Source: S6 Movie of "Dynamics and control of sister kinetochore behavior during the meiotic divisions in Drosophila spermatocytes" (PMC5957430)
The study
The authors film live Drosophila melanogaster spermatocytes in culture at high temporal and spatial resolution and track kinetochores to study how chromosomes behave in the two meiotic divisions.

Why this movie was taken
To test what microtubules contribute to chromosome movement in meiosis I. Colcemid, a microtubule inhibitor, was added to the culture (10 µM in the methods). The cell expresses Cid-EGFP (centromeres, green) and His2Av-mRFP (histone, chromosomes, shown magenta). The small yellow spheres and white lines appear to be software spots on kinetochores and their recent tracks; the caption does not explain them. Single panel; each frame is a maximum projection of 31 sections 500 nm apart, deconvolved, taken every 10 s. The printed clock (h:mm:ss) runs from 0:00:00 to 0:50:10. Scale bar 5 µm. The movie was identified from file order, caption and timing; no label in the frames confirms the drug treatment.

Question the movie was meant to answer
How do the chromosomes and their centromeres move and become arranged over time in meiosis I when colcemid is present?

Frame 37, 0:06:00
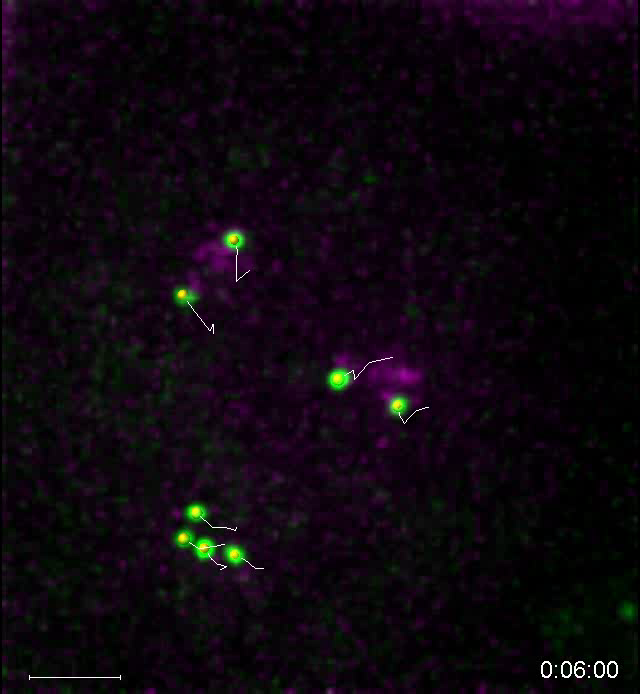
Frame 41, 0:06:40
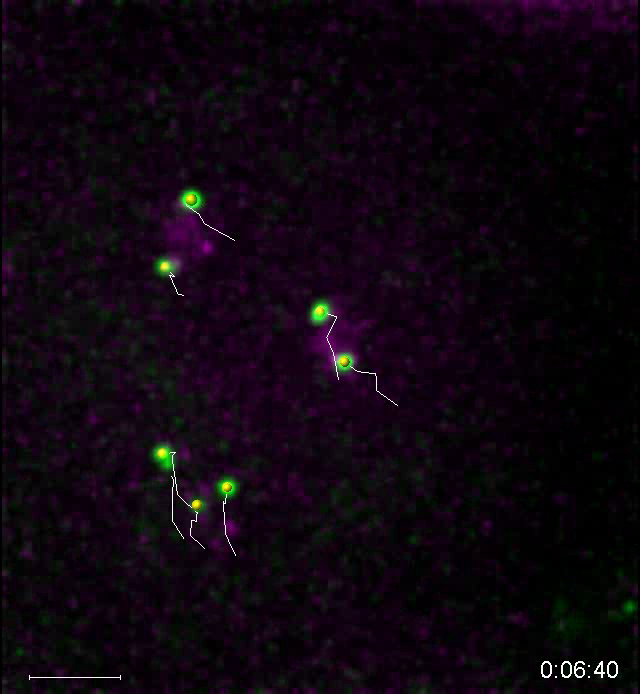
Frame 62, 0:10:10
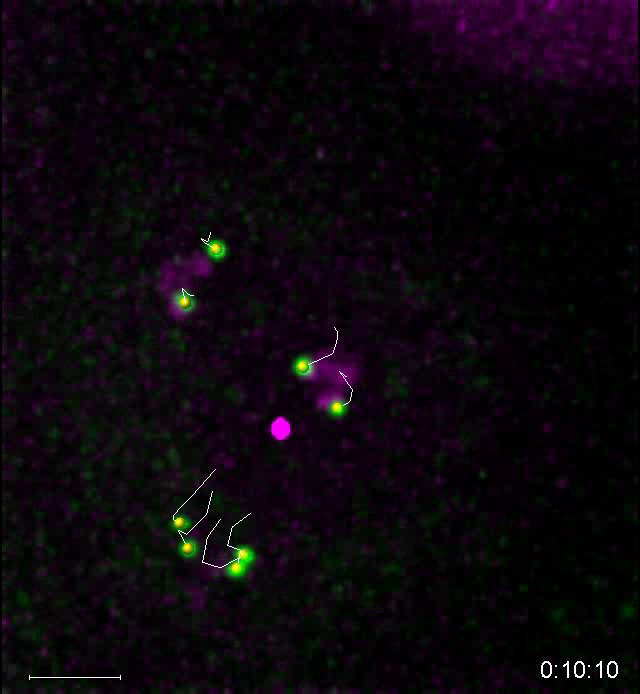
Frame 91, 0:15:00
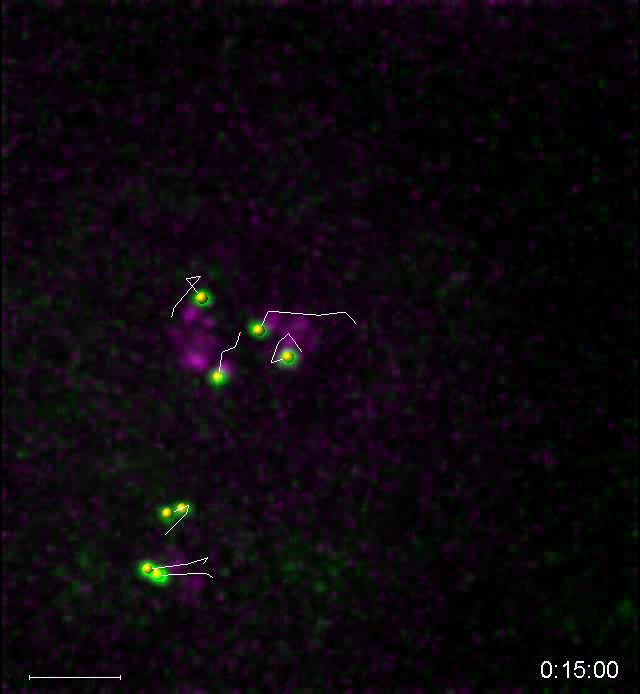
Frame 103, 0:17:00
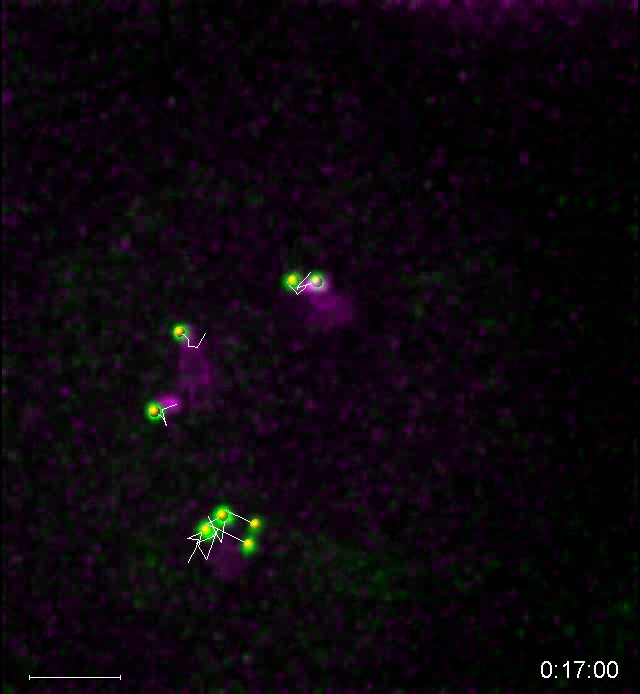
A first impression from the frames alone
The lower group's centromeres keep facing the same side of the cell for most of 46 min although their order is repeatedly shuffled. Seen: in most sampled frames where a dense His2Av patch can be assigned to this group, it lies below or to the right of the four centromeres (for example 4:10, 8:30, 12:50, 15:40, 17:10, 24:20, 28:40, 31:30, 38:40, 43:20, 50:10); at 34:20 it lies between them. I saw no sampled frame with the patch clearly on the opposite side. Meanwhile the centromeres bunch, swap neighbours and re-sort, and the whole array turns. The notes treat the shared facing as two episodes; here it looks nearly continuous. Inference: a lasting directional cue, such as a colcemid-resistant aster or centrosome, or a tether of centromeres to an envelope remnant. A chance resting position is less attractive over this time, but a chromatin anchor such as the nucleolus or XY conjunction site could give the same pattern.

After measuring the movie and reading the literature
Centromeres sit beside their visible chromatin, as expected
In one fly sperm-forming cell whose microtubules were disrupted, the centromeres of one chromosome group usually lay on the same side of their visible chromatin, but the arrangement flipped twice for minutes at a time, and the separation matches the known structure of the X chromosome, so no hidden directional cue has been shown.

What cannot be settled comes first. S6 is one cell in projection, with no tubulin, centrosome or membrane marker, and no second colcemid movie exists. Any cause of a preferred direction is untested.

The first reader saw the lower four centromeres of a colcemid-treated spermatocyte facing one side of their chromatin for 46 minutes. Measured frame by frame, the bias is real: the chromatin lies below or right in 207 of 227 usable frames, mean -45 degrees, R = 0.73. It is not continuous. The patch lies above in 15 of 23 usable frames at 20:40-25:40 and 17 of 17 at 32:40-36:30, against 7 of 187 elsewhere. The first episode is mainly a turn; the second is a clear reversal. Before frame 221 the direction wanders by 50-76 degrees over two minutes; the last 14 minutes are locked (R = 0.96) while kinetochores slow. Two chance tests disagree: a random walk from the cell's own turns gives p = 0.06, a Rayleigh estimate p = 0.0003.

The separation itself has an ordinary explanation. The paper states that chromosome 4, the Y and the proximal X carry little His2Av-mRFP, leaving the distal X as the visible patch (S1 Text, S5 Fig). Its image gives about 1.4 um between centromeres and patch; here it is 1.55 um. In S5 Movie, without colcemid and without kinetochore function, the patch beside the labelled XY kinetochores is also one-sided and steady within two-minute blocks (R = 0.85-0.96 in 8 of 8 blocks from frame 49), turning about 200 degrees over 14 minutes. An untreated cell shows one-sided XY chromatin too, though chromosome 4 lies apart there.

Several results go against this reading. S6 is more consistent overall than S5 (R 0.73 against 0.32), although S5 has a spindle. One autosome's chromatin also lay to the right in 87% of early frames, before the autosomes diverged from the lower group. Two tubulin foci persist at the cell edge in colcemid (S7A), centrioles stay at the membrane, and the envelope is only fenestrated. S7D, probably this cell, labels the close pairs 3 and 4, and the close pairs are in the lower group; yet its weak histone signal and the brightest centromere in 193 of 207 frames favour XY plus 4. Identity is thus inferred.

Verdict: bias confirmed in one cell, continuity refuted, cue unsupported. The underlying asymmetry is already described in the source paper.

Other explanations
(a) Colcemid-resistant centrosome or aster as cue, about 5%. For: S7A shows two tubulin foci persisting near the cell edge for at least 28 min; centrioles stay at the plasma membrane in colcemid; partial shared rightward facing of one autosome early (R = 0.62). Against: no spindle forms, the lower group reverses, and in frames 151-302 the two autosomes point +95 and -125 deg (bivalent identity may swap once they merge).
(b) Tether to an envelope remnant, about 10%. For: the envelope is only fenestrated. Against: the two excursions. The group's 15 um image displacement is not good evidence, because whole-cell drift is not removed.
(c) Artefact, about 3%. Offsets are too large and variable for a fixed channel shift; no duplicate frames; overlay masked. Projection can hide z.
(d) Wrong identity, about 15% (independent of a-c). S7D, probably this cell (bursts near 360-370 and 2080 s, later slowdown), labels the close pairs chr 3 and 4. The lower group has the close pairs here (0.94 and 1.40 um against 2.29 and 3.69 um), so by those labels it is 3+4. Against that: weak His2Av, and the brightest Cid dot is in the lower group in 193 of 207 frames, as expected for Y.

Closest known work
Nearest: PMC5957430 (source, opened). Same: XY bivalent has one-sided His2Av, with Y, 4 and proximal X dim. Left as new: only the direction-over-time measurement in one colcemid cell, with two excursions; no new mechanism. PMC9359577 (opened passages): chr 4 close to the XY territory in 72% of S5/6 spermatocytes, separating at condensation; no colcemid or facing. PMC317275 (opened passages): colcemid keeps centrioles at the plasma membrane and the envelope is fenestrated; I found no report of centromere facing in the passages read. PMC8559962: search abstract only, not opened.

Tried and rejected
Shared facing of all bivalents: not supported over the whole movie, though partly present in frames 16-150. Patch fixed relative to the upper group: weaker, R = 0.57. Bright pair only: R = 0.63. Other thresholds: mean -42 to -46 deg, excursions persist at every setting. Duplicate frames: none. S5 as a test of persistence: steady for minutes, rotates over the movie.

